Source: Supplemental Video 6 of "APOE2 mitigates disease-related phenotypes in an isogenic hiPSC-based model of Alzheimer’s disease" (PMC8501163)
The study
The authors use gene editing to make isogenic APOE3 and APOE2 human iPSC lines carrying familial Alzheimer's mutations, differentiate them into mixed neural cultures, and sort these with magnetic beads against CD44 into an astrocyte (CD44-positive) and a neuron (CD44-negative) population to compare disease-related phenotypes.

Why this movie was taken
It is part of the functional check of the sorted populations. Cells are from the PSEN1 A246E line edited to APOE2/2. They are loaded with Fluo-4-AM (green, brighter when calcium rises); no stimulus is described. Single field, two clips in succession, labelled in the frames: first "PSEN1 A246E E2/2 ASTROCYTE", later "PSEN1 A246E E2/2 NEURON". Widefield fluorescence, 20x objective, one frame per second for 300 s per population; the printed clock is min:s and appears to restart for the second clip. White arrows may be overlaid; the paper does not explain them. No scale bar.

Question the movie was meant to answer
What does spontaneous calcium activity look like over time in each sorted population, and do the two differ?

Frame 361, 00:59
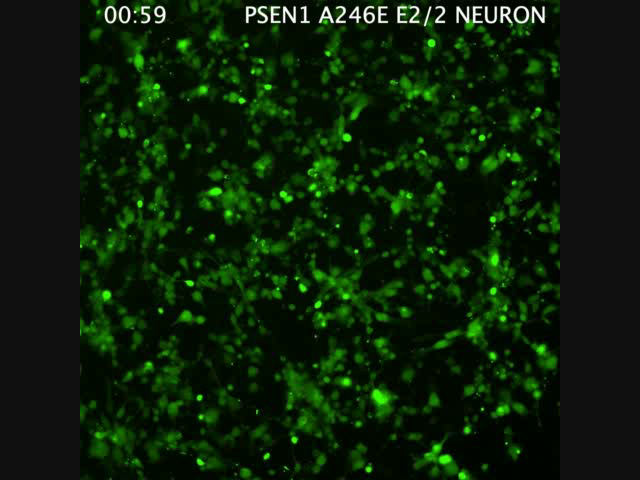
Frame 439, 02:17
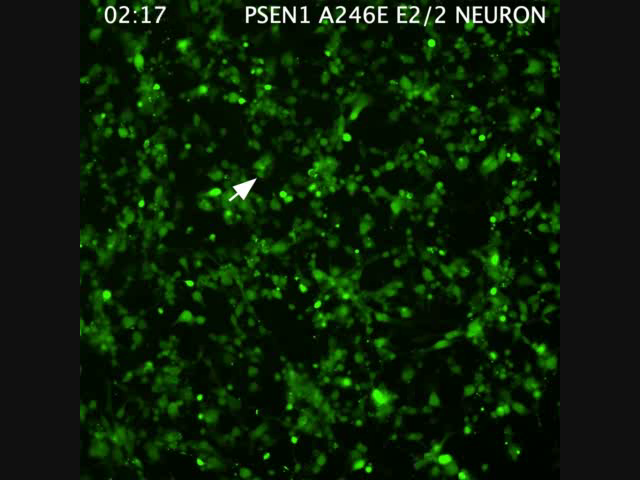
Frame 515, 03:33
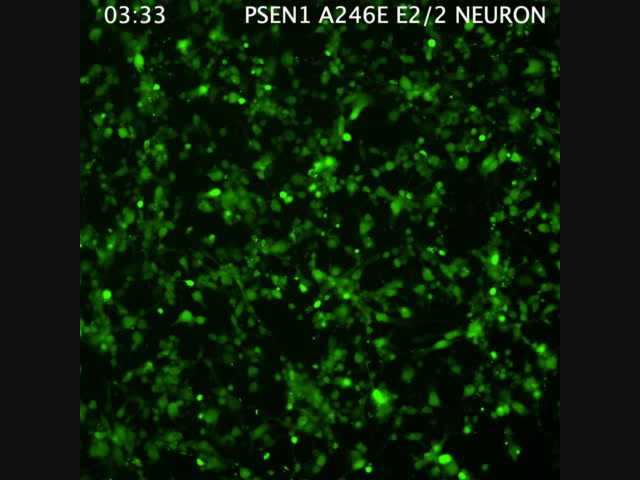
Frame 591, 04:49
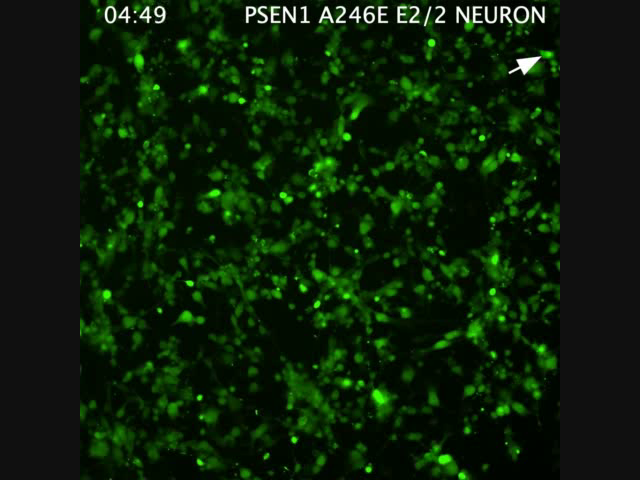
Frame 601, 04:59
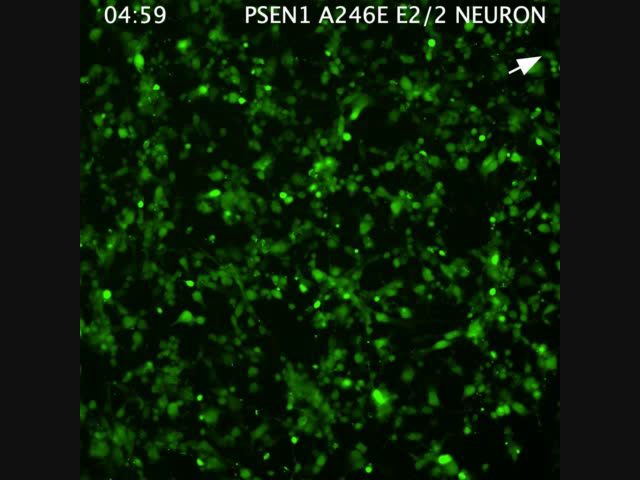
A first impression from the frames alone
A neuron starts from rest, fires an accelerating train of uniform calcium transients, then stops abruptly. The frames show seven jumps of almost equal height (03:43, 04:03, 04:13, 04:25, 04:33, 04:41, 04:47). The intervals shorten overall from 20 s to 6 s, and the calcium left between events rises. At the last spacing another event was due about 04:53, but calcium falls to near rest and none follows by 04:59. Voltage-gated calcium entry during spike bursts is known to give steep rises and pumped decays. My inference is that residual calcium or a slow depolarisation raises excitability until a terminating process takes over, such as calcium-activated potassium current or depolarisation block. Dye loading, phototoxicity or incipient injury could also produce a late-onset train. The recording ends too soon to show whether the stop is a true pause or one long interval.

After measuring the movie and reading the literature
Quiet neuron begins pulsing late; acceleration is unproven
One neuron that was quiet for about 220 seconds gave seven large calcium pulses in the last 80 seconds of the clip, but the speeding-up is no more than chance would give across many neurons, and the equal heights, calcium build-up and sudden stop are not shown.

What cannot be tested comes first: with no longer recording, voltage, blockers or light series, neither the cause of this train nor its true ending can be known from the movie.

What is seen, in one cell, is a real late awakening. For about 220 s the Fluo-4 signal is flat; seven steep rises follow at 223, 243, 253, 265, 273, 281 and 287 s, each decaying over seconds. The field hardly moves and no neighbour follows the cell.

The intervals, 20, 10, 12, 8, 8 and 6 s, tend to shorten (p = 0.014 within this cell), but without the first p = 0.067. The cell was hand-picked, so I ran the same test on other neurons in all six clips. With three detection settings, 1 of 31, 3 of 64 and 8 of 104 neurons contain such a run, against 1.5, 2.8 and 5.2 expected from shuffling. The last count is above expectation but not significantly (p = 0.14).

Equal heights are at least partly a display limit: peaks sit at 242-249 of 255, with more clipped pixels in later events. Calcium does not build up when compared 2 and 4 s after each event. At 6 s the decay does stall after the fourth and fifth events, a point in favour of extra activity between events, or of compression holding the picture.

The stop is not shown. The clip ends 12 s after the last event, within gaps already present in the train. Of runs of short intervals elsewhere and here, 21 of 30 (loose setting) or 11 of 14 (strict) are followed by a longer gap and another event; the rest meet the clip's end. A bright Video 4 neuron fades, falls quiet and restarts.

Late onset itself is the least ordinary part. Only 2 of 136 or 3 of 160 neurons first fire after 150 s, all in the two PSEN1 clips. That is too few to assign to genotype, light or dye. Activity in the rest of this clip does not rise; in Video 5 it does, on small counts.

The paper reports frequent neuronal firing and plots irregular traces, but not this cell; supplementary Figs S5-S7 contain no calcium data. The nearest work I opened, PMC11341060, already describes spontaneous oscillations and disordered bursts in PSEN1 A246E neurons. My reading, at about 65%, is ordinary intermittent firing cut short by the recording; a genuine ramp in one cell is not excluded.

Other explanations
1) Real ramp in drive or excitability, about 15%. For: interval order, stalled decay. Against: depends heavily on the first interval; not beyond shuffle across cells; no matched-delay calcium rise at 2 or 4 s. Untested: voltage.
2) Late onset provoked by light or dye, about 12%. For: late-onset cells are seen in both PSEN1 clips, and Video 5 counts rise (9,11,17 or 9,9,16 per 100 s). Fluo-4 induced spikes in rat SCN cells. Against: without this cell the same Video 6 clip is not rising (33,43,35 or 20,24,23), nor are Videos 1-4; the earlier apparent rise 8,10,22 included this cell's seven events and missed small events. Dye here was 1 uM AM against 20 uM AM there. No dose series exists.
3) PSEN1-linked store release (ryanodine receptor) making the transients: compatible with 1 and 2, untestable here; trains also occur in the APP clips.
4) Calcium-activated potassium current or depolarisation block ending the train, about 3%: no ending is demonstrated.
5) Motion, focus or codec artefact producing the events: below 1%.

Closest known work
Nearest: PMC11341060 (opened, passages). Same: human iPSC neurons with PSEN1 A246E show repeated spontaneous calcium oscillations and disordered bursts, removed by RyR2 inhibitors. Differs: Cal-520, APOE not edited; passages read describe no accelerate-and-stop train. Left as new: only one APOE2/2 cell with late onset and a chance-level interval trend.
PMC2835761 (opened, passages). Same: Fluo-4 AM, about 1 s sampling, spike widths and intervals varying without discernible pattern. Differs: rat SCN, 20 uM load, spikes dye-induced.
PMC2917103 (opened, passages). Same: calcium spike intervals of tens of seconds form random sequences. Differs: astrocytes and modelling, store-release spikes.
PMC9399774, PMC13669279: search abstracts only, not opened.

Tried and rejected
Drift, focus, codec refresh and neighbour bleed-through as causes. Calcium accumulation. A common accelerating motif. A movie-wide late rise in Video 6: not present once small events are counted and this cell removed. Withdrawn from my first version: '32 of 38 neurons lengthen and resume' and '5 of 71 late-onset', because that detector missed small events. Limits: detectors use compressed 2-s samples; peak-prominence may count noise at the loose setting and miss events at the strict one; nearby maxima may count one cell twice. All detectors recover this cell's seven events.

